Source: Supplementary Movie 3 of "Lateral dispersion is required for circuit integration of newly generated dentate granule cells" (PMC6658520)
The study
The authors label newborn neurons in the dentate gyrus of adult mice with a GFP retrovirus, which marks cells by birth date, and follow their early behaviour in the neurogenic zone (subgranular zone) by live imaging. They also test the role of gap junctions between these cells.

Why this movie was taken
It is part of the basic in vivo description of untreated, GFP-labelled cells, and addresses their relation to blood vessels. A lens was implanted above the subgranular zone 2 days after virus injection; after 2-3 days of recovery, a miniature microscope with a single focal plane imaged the freely moving mouse. Greyscale shows GFP fluorescence (labelled cells bright). Red arrows, added by the authors, point to a vessel. Green dots and lines are the added track of one neuron. By the methods, images were taken every 10 min for about 48 h, each a projection of five frames; the exact interval and span of this file are unsure. No clock or scale bar is visible in the frames supplied.

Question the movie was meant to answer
How does the tracked newborn neuron behave over time, and how does its position relate to the vessel?

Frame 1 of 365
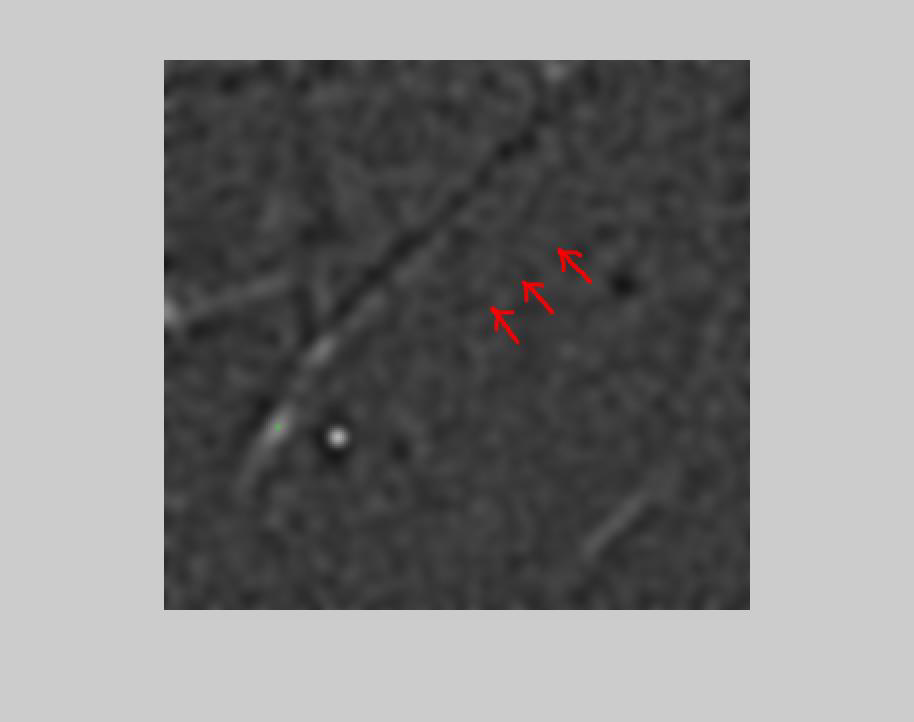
The subgranular zone is a thin germinal layer at the base of the dentate granule cell layer, where radial glia-like stem cells produce progenitors and neuroblasts close to a dense capillary bed. The retrovirus integrates only in cells passing through division, so GFP marks a cohort now about 4-5 days old: mostly late progenitors and immature neurons, probably still weakly anchored and not yet wired into the circuit. Earlier work on fixed tissue suggests that such cells spread tangentially along vessels before settling and moving slightly outward; endothelial signals and the vessel's basement membrane could support them or guide them. The movie tests whether one living cell moves and whether its path follows a vessel.

At the start, the tracked neuron lies near one end of a long, dark, unlabelled strip toward which the arrows point, most likely the vessel, where blood carries no GFP and absorbs light. The cell's GFP signal is elongated along that same axis, and a second bright patch lies further along the strip, either another cell or part of a process. This fits perivascular alignment, but a single focal plane cannot prove contact. The track is only a point, so no movement is shown yet.

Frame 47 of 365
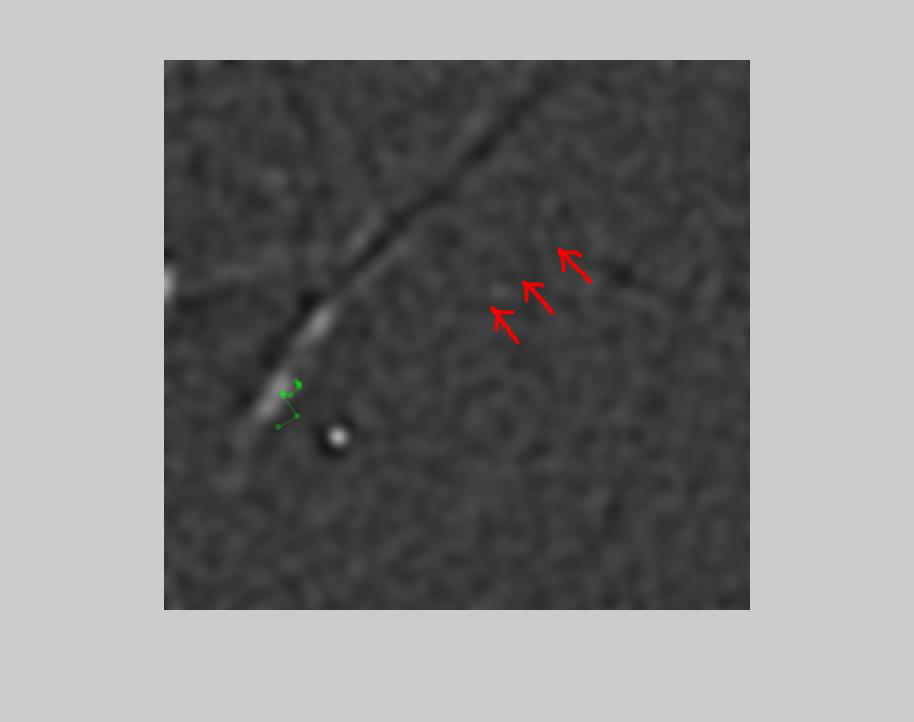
The tracked neuron keeps its place and alignment along the vessel, with little convincing migration of its own so far. Its track makes a few early steps along the vessel's axis toward the arrowed stretch, then clusters in small back-and-forth steps. However, the second GFP patch, the vessel and the labelled cell off to the side shift in broadly the same direction, and the spacing between the two perivascular patches hardly changes. Much of the tracked displacement is therefore probably whole-tissue motion in the moving animal.

An immature neuron can pause like this while its leading process samples the vessel wall and matrix before the soma follows. A faint line now runs along the vessel beyond the second patch and could be such a process, though it is close to background. The side cell's process and a distant labelled fibre both fade; two separate structures dimming together suggests a focal shift as much as retraction.

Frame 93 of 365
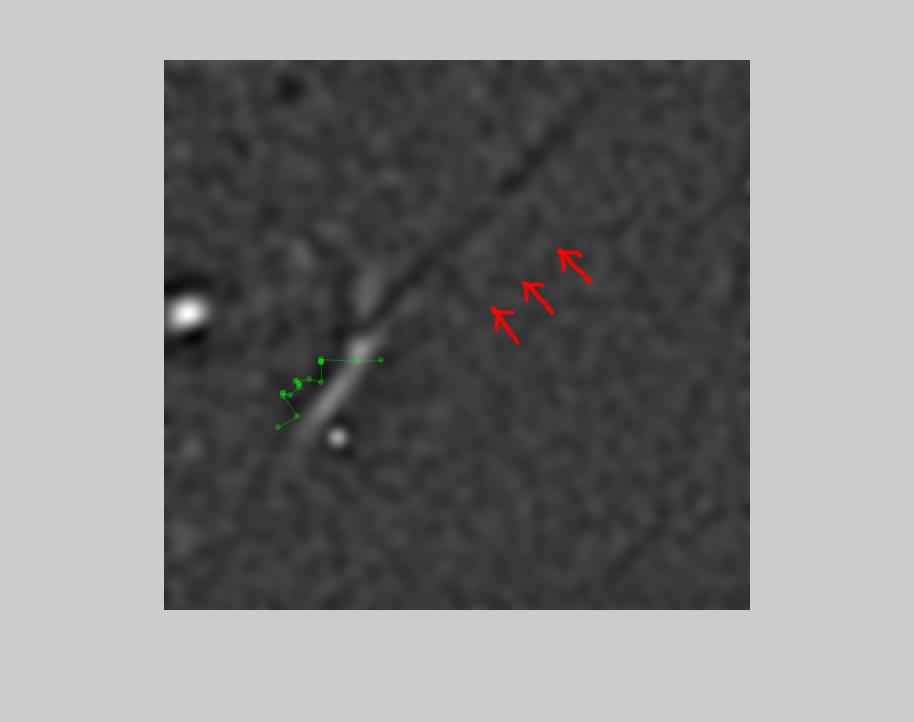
The tracked neuron remains aligned with the vessel, but these frames do not yet show it migrating along it. The track's last sideways jumps follow the labelled body, yet the vessel makes nearly the same jump: cell and vessel shift abruptly together just before the first track jump, move further sideways, and then partly swing back, leaving the track's end off to one side. The distance from the side cell to the forward perivascular swelling stays nearly constant, which again points to tissue displacement rather than locomotion. The small round spot stays put throughout, so it is probably fixed to the optics.

The two perivascular patches now look like one rod with a forward swelling, so they may be parts of a single bipolar cell: a soma and a thick process, as is typical of tangentially migrating neuroblasts. Two cells in line remain possible. A thin line along the vessel becomes clearer and then fades, consistent with a leading process; the side cell's process reappears and fades similarly, favouring focal change over repeated growth and retraction. A short labelled structure appears beside the vessel in the same frame as the abrupt shift, so it probably came into focus then rather than growing.

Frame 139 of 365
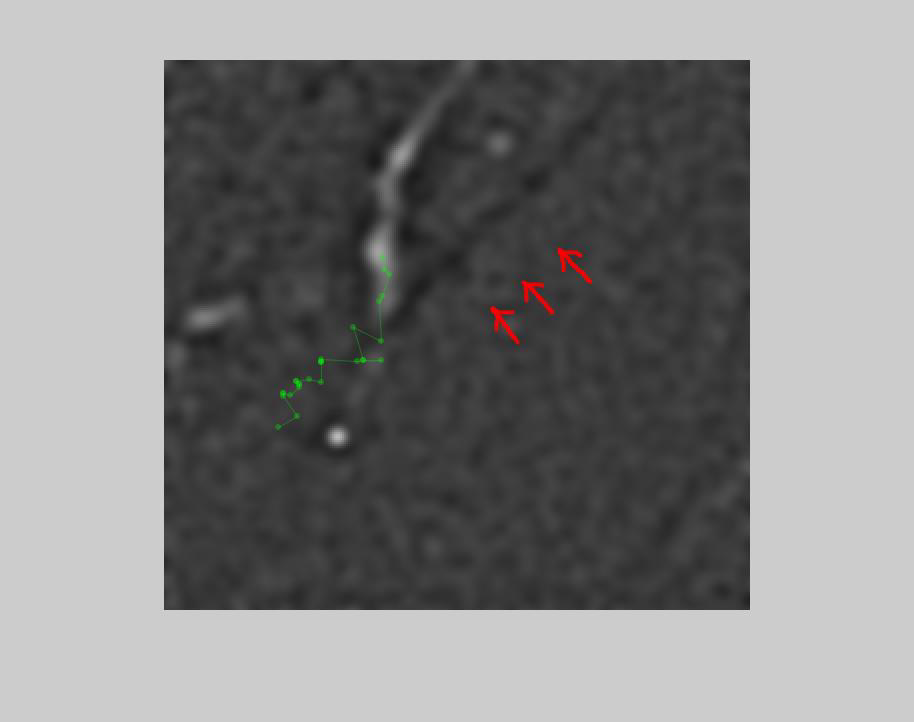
The tracked neuron now appears to be migrating: it sends a leading process ahead, then moves its body into it. The short labelled structure noted earlier, beside the vessel, lies on this route and is probably part of that process. A long process appears beyond it, and the swelling, probably the soma, advances in steps while GFP disappears from the old rear position. The vessel and side cell do not make a matching shift, so unlike the earlier displacement, this is hard to explain by tissue motion.

The new process leaves the arrowed vessel at an angle and the soma follows it, so the vessel may have aligned the cell at first without dictating its whole path. In other migrating neurons, microtubule motors and actomyosin pull the nucleus into the leading process and retract the rear; here that is inferred. The abrupt dimming of the side cell suggests a focal change, which may exaggerate the process's growth, and its forward swelling could be a second cell.

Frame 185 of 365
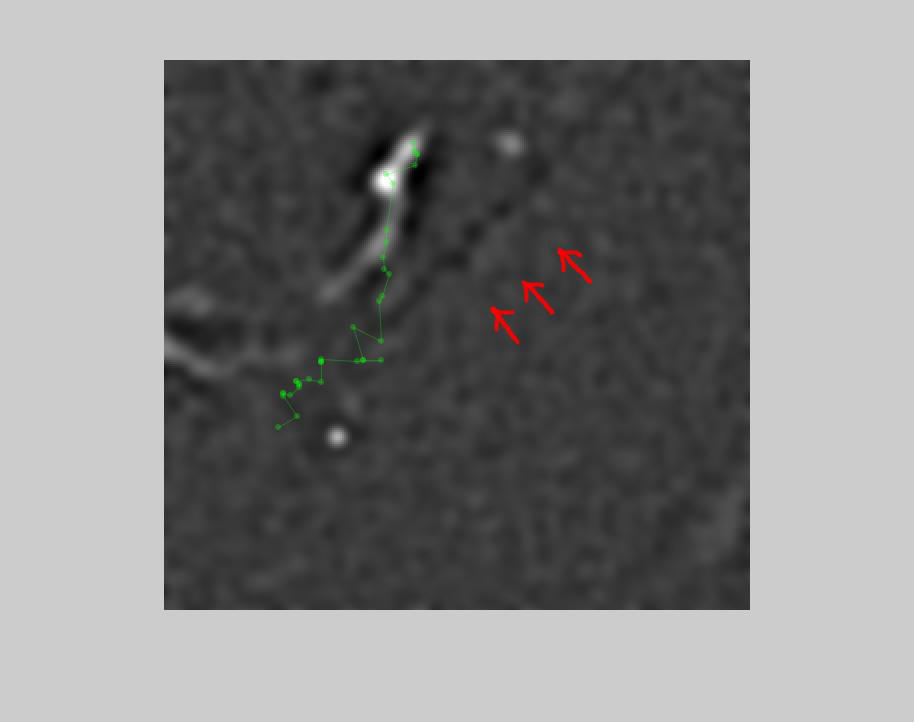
The neuron completes a forward step, pauses, then appears to reverse. The rear body slides up to the forward swelling and the two become one compact, bright soma with a leading process ahead. This favours a single cell whose nucleus and cytoplasm moved into a dilated leading process, the saltatory movement known from other migrating neurons, although two overlapping cells remain possible. The soma is now clear of the arrowed vessel, but its leading process runs roughly parallel to it, so any guidance here probably does not require direct contact.

After the pause, the leading process shortens, a long process curves out from the former rear, and the brightest part of the soma steps back. The vessel shows no matching shift, so repolarisation is likely, perhaps through centrosome and cytoskeletal reorientation. The abrupt change could be partly focal: near the side cell's place, another bright body appears and vanishes, leaving curved processes.

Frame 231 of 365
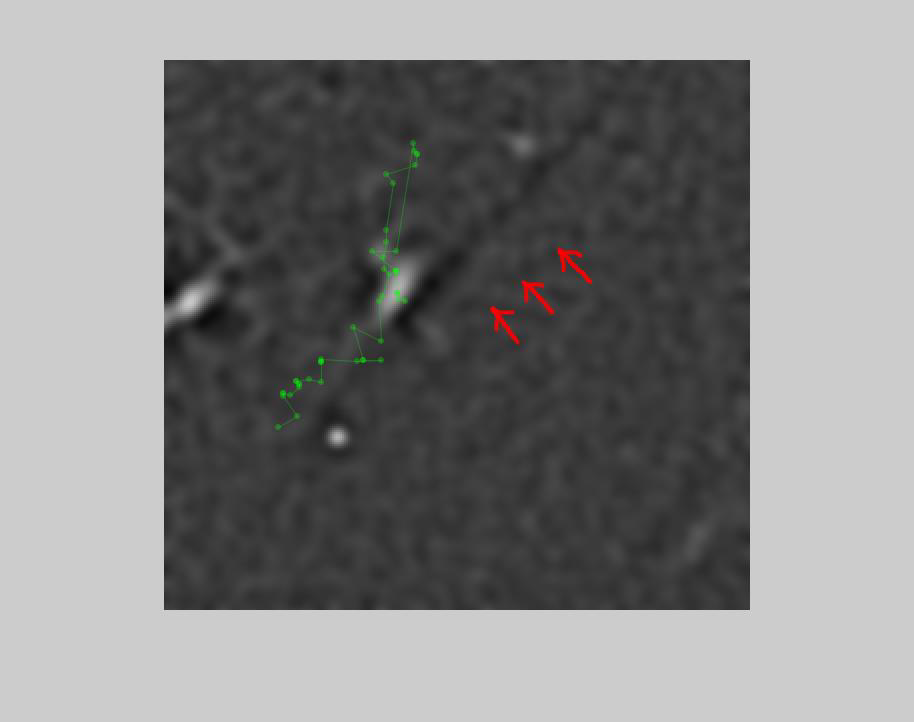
The neuron reverses, withdrawing its former leading process and carrying its soma back toward the vessel. Most of the retreat comes at once: between two consecutive frames the soma moves more than its own length into the long rear process, while a nearby faint spot moves only about a sixth as far, so the reversal is real. Such a leap means either a very fast nuclear step or a gap in the recording. A second short process becomes visible on the vessel side in the same step. The soma then pauses at this fork, the far end of the rear process shortens and fades, and GFP shifts into the vessel-side branch until the cell becomes a short spindle beside and nearly parallel to the vessel. The last small sideways shift is shared with the vessel and is probably tissue motion.

This looks like a choice between two processes, with the nucleus probably pulled into the better-anchored one. Returning to the vessel strengthens the case for a vascular cue, adhesive or secreted. Contact remains unproven, because bright cells have a dark rim in these processed frames that blends with the vessel's edge. Dimming and loss of fine processes may be partly focal. A separate labelled cell brightens at the field's edge and shows branched processes.

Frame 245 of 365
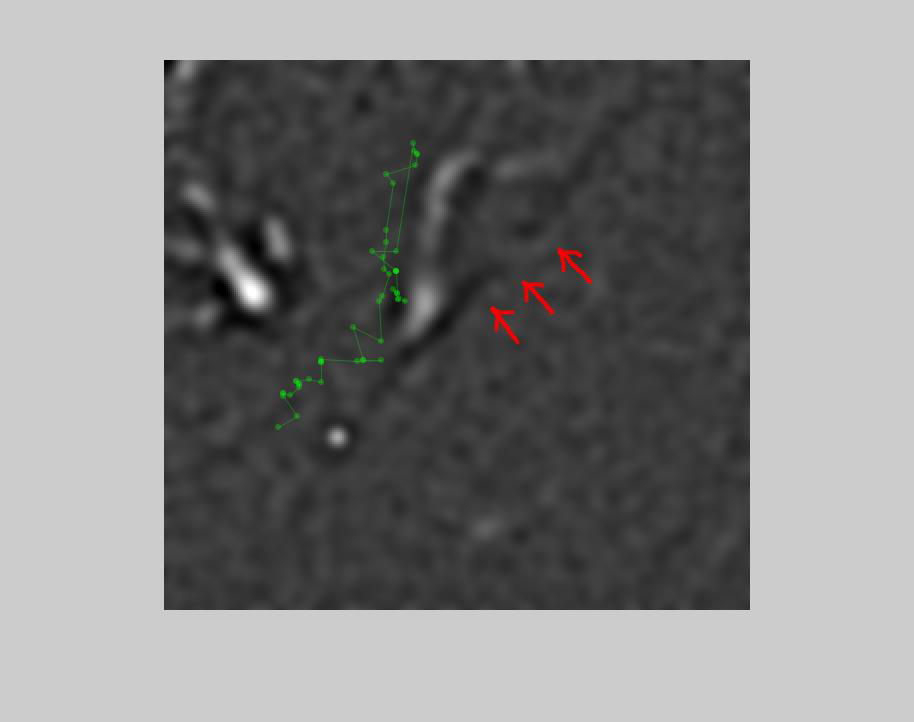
The neuron stays beside the vessel while a long process reappears along the route from which it had retreated, so it may be probing again rather than settling. The soma hardly moves at first. The process does not visibly lengthen from the soma: a faint stretch appears partway along the route, then a slightly swollen tip appears beyond it in a single step and holds its place while the part nearer the soma brightens. An old process returning to focus therefore explains this at least as well as an advancing growth cone, and the side cell's processes brighten too. GFP also gathers at the process base, possibly cytoplasm entering ahead of the nucleus, but the soma has not followed.

The last change is abrupt: the soma and vessel shift together, and a bright, branched body oriented differently appears near the side cell's position. This is mostly tissue displacement and a focal change, not migration. The tracked process now looks thicker and hooked toward the vessel, which suggests steering, although the segment beyond the hook may belong to the separate faint spot seen there earlier.

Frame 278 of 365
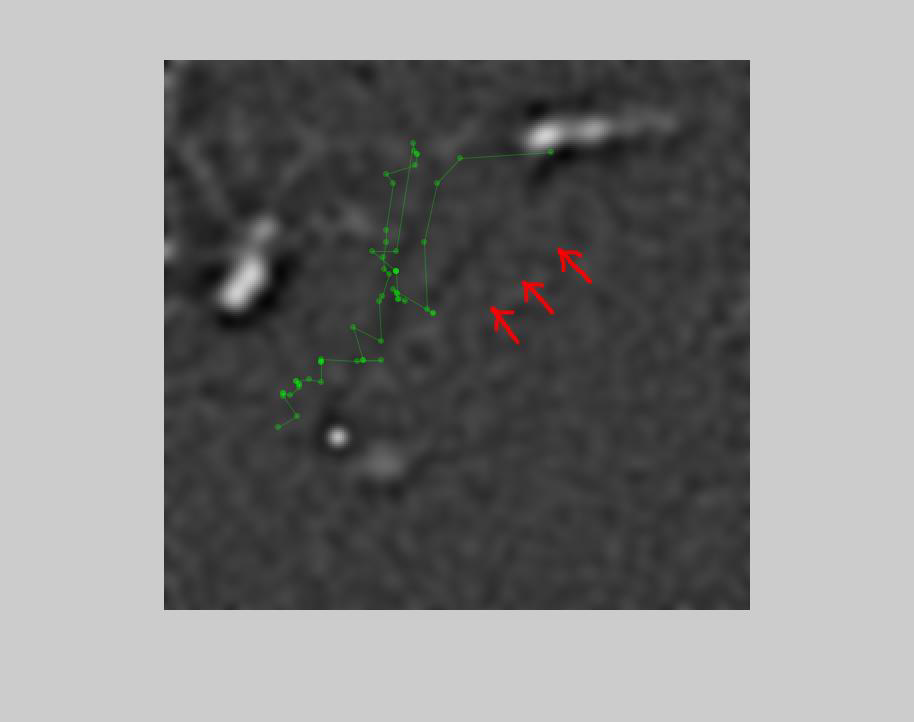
The neuron commits to the long process already lying ahead of it and carries its whole body along it, away from the arrowed stretch of vessel. At first the soma waits beside the vessel while the process keeps its hooked shape. The soma then stretches into the process, bends around the hook and emerges beyond it, while GFP clears from the old position without leaving a visible trailing process. The vessel, while still visible, and the side cell do not travel with it, so this is real migration and the fastest sustained advance so far.

Because the soma passes through the hook, the segment beyond it was probably this cell's own process, rather than a separate structure as I suggested. The process seems to set the path, with the nucleus probably drawn in by microtubule motors and actomyosin. The bright body again has a swelling ahead, perhaps a cytoplasmic dilation, and a thin process beyond. The new heading runs toward the vessel's onward course, but the vessel has now faded, so renewed contact cannot be judged.

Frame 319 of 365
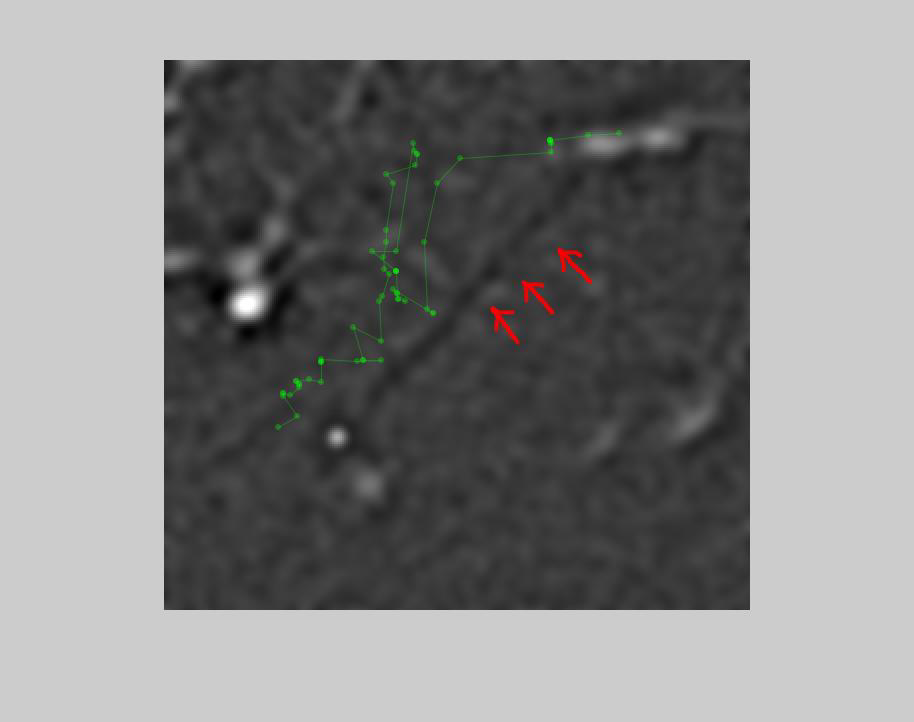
The neuron pauses, then makes another forward step on the same heading. For roughly the first half of the interval the soma holds its place while the swelling ahead blends into a tapering process. GFP then redistributes into that process: the bright rear dims, the body becomes a long, more even rod, and it finally advances as two swellings with a thin process reaching the field's edge. The vessel and side cell do not shift with it. This repeats the pause-and-step pattern, probably a nucleus drawn into a dilated process, although the dimming could be partly focal.

The vessel is visible again, and its line runs obliquely up to the neuron's present position. The cell has therefore rejoined the vessel's course, but it lies at an angle and is moving past it, so the vessel looks more like one cue or waypoint than a continuous track.

The side cell's soma rounds up, and its process lengthens and later fragments or leaves focus. Another elongated labelled cell enters from the opposite edge, probably a second migrating neuron.

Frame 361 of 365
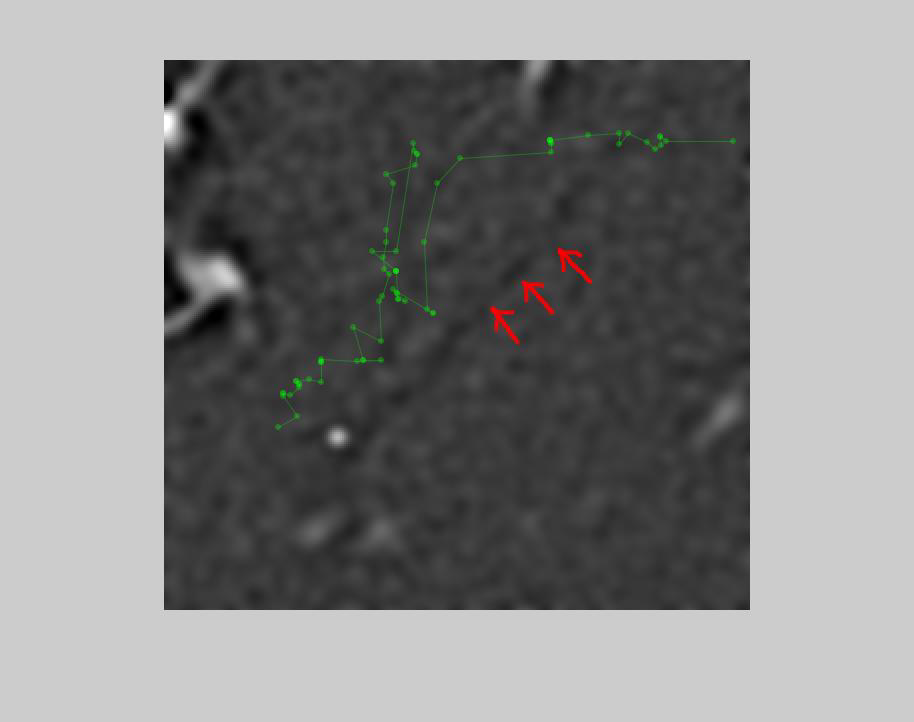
The neuron completes one more step, pauses, then sets off again and is lost at the field's edge. Its rear GFP swelling dims and merges with the forward one, leaving a single compact soma about where the forward swelling had been, with a thin process still ahead. The vessel shows no matching shift, so this is probably the nucleus catching up with the dilated leading process, and it strengthens the single-cell reading. The soma then holds still, just beyond where the vessel's line meets its path.

Just before the loss, the compact soma stretches and its GFP flows along the process until the brightest part nears the field's edge, while the vessel and side cell stay still: a real further step on the same heading. The track's final long jump ends about where this body was last seen. The neuron then vanishes in one frame, as the side cell changes shape and position and other labelled structures appear. It probably left the field, although a simultaneous change of focus could have helped to hide it.

The second elongated cell moves inward behind a faint process, becomes a compact spindle, then retreats much farther than the vessel shifts, so reversal is not unique to the tracked neuron. Overall, the tracked neuron migrates in steps, probes and reverses, meeting the vessel intermittently rather than following it throughout.

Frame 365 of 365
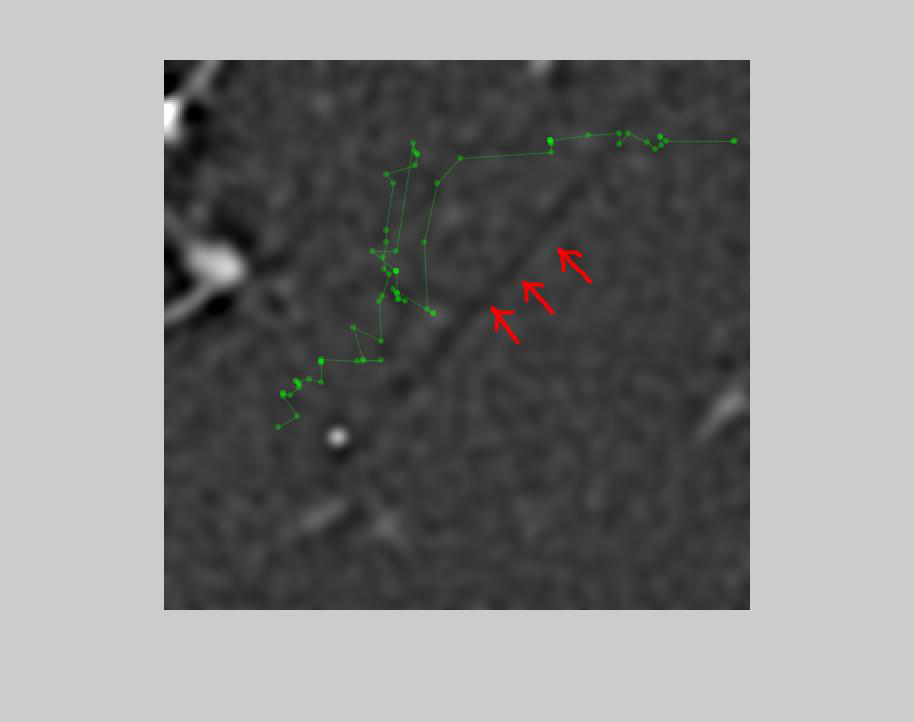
The tracked neuron does not reappear, and the other labelled cells show no convincing migration in this last short stretch. The side cell, the labelled cells at the field's edges and the faint bodies below all shift slightly in the same direction while the optics-fixed spot stays put, so this is tissue motion. The second elongated cell's small shift fits the same drift and adds nothing to its earlier retreat.

The vessel becomes distinct again, running up toward the neuron's last resting place, yet no soma lies there or at the edge it had been approaching. That weakens focal loss as the sole explanation. Together with the step just before it vanished, it makes departure along its forward heading, out of the field, the likelier reading; movement to another depth remains possible.

The movie thus supports stepwise, reversible migration with intermittent vessel association. Whether the vessel guides the cell, and whether the two touch, remains untested here.

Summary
Newborn granule neurons arise in the subgranular zone beside capillaries and can spread along this layer before settling. In such cells, a process typically explores ahead, and microtubule motors and actomyosin then draw in the nucleus; that machinery is inferred here. Times are frame numbers because the interval is unsure (365 frames in about 48 h would be roughly 8 min each).

The neuron begins aligned with the vessel. Until about frame 93, most tracked displacement is shared with the tissue. By 139 the cell extends a long process away from the arrowed vessel and its soma advances. By 185 its two swellings merge into one soma, which pauses and starts to reverse; most of the retreat happens between frames 185 and 186. By 231 it is back beside the vessel as a short spindle. A process reappears ahead of it by 245, by growth or return to focus. The neuron moves rapidly around a bend by 278, and steps past the vessel's onward course by 319. It compacts and pauses, then stretches to the field's edge at 359–360. At 361 it is gone, having probably left the field.

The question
The movie answers this partly. The behaviour is fairly clear: the neuron migrates in steps, pauses, reverses and sets off again along a process lying ahead (frames 93–139, 185–231, 245–319, 358–360), while the vessel does not make matching shifts. Its relation to the vessel is less clear. It starts aligned with the vessel (frame 1), leaves it at an angle (139), returns beside it (231), and meets its course again obliquely (319). Association is therefore intermittent, compatible with a vascular cue but not with continuous tracking. A single focal plane, with dark rims around bright cells, cannot show contact, and one cell cannot establish guidance. The track also includes tissue motion, especially before frame 93; its final jump ends where the cell was last seen, at frame 360.

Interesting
First, the neuron reverses by moving its soma into a rear process, then into a vessel-side branch (185–231). This could mean that competing processes test adhesion before polarity is set. I am fairly confident of the reversal, less of the branch choice or the speed, because a recording gap could explain the one-frame leap. Imaging a centrosome marker in volume, with adhesion perturbed, would test it.

Second, a swelling repeatedly lies ahead of the rear body before the two merge (139–185, 319–361). It could be a cytoplasmic dilation preceding nuclear movement, as described in migrating cortical neurons [PMC8353494]. Confidence is moderate, because overlapping cells are possible. A nuclear label with sparse GFP, followed by myosin or dynein inhibition, would separate these.

Third, the neuron pauses beside the vessel (231–245) and again just beyond its line (about 342–356). Vessels could be stopping or decision points. Confidence is low, as it also pauses away from the vessel (by 185). Labelling vessels and measuring pauses against distance in many drift-corrected cells, then disrupting endothelial signals, would test this.

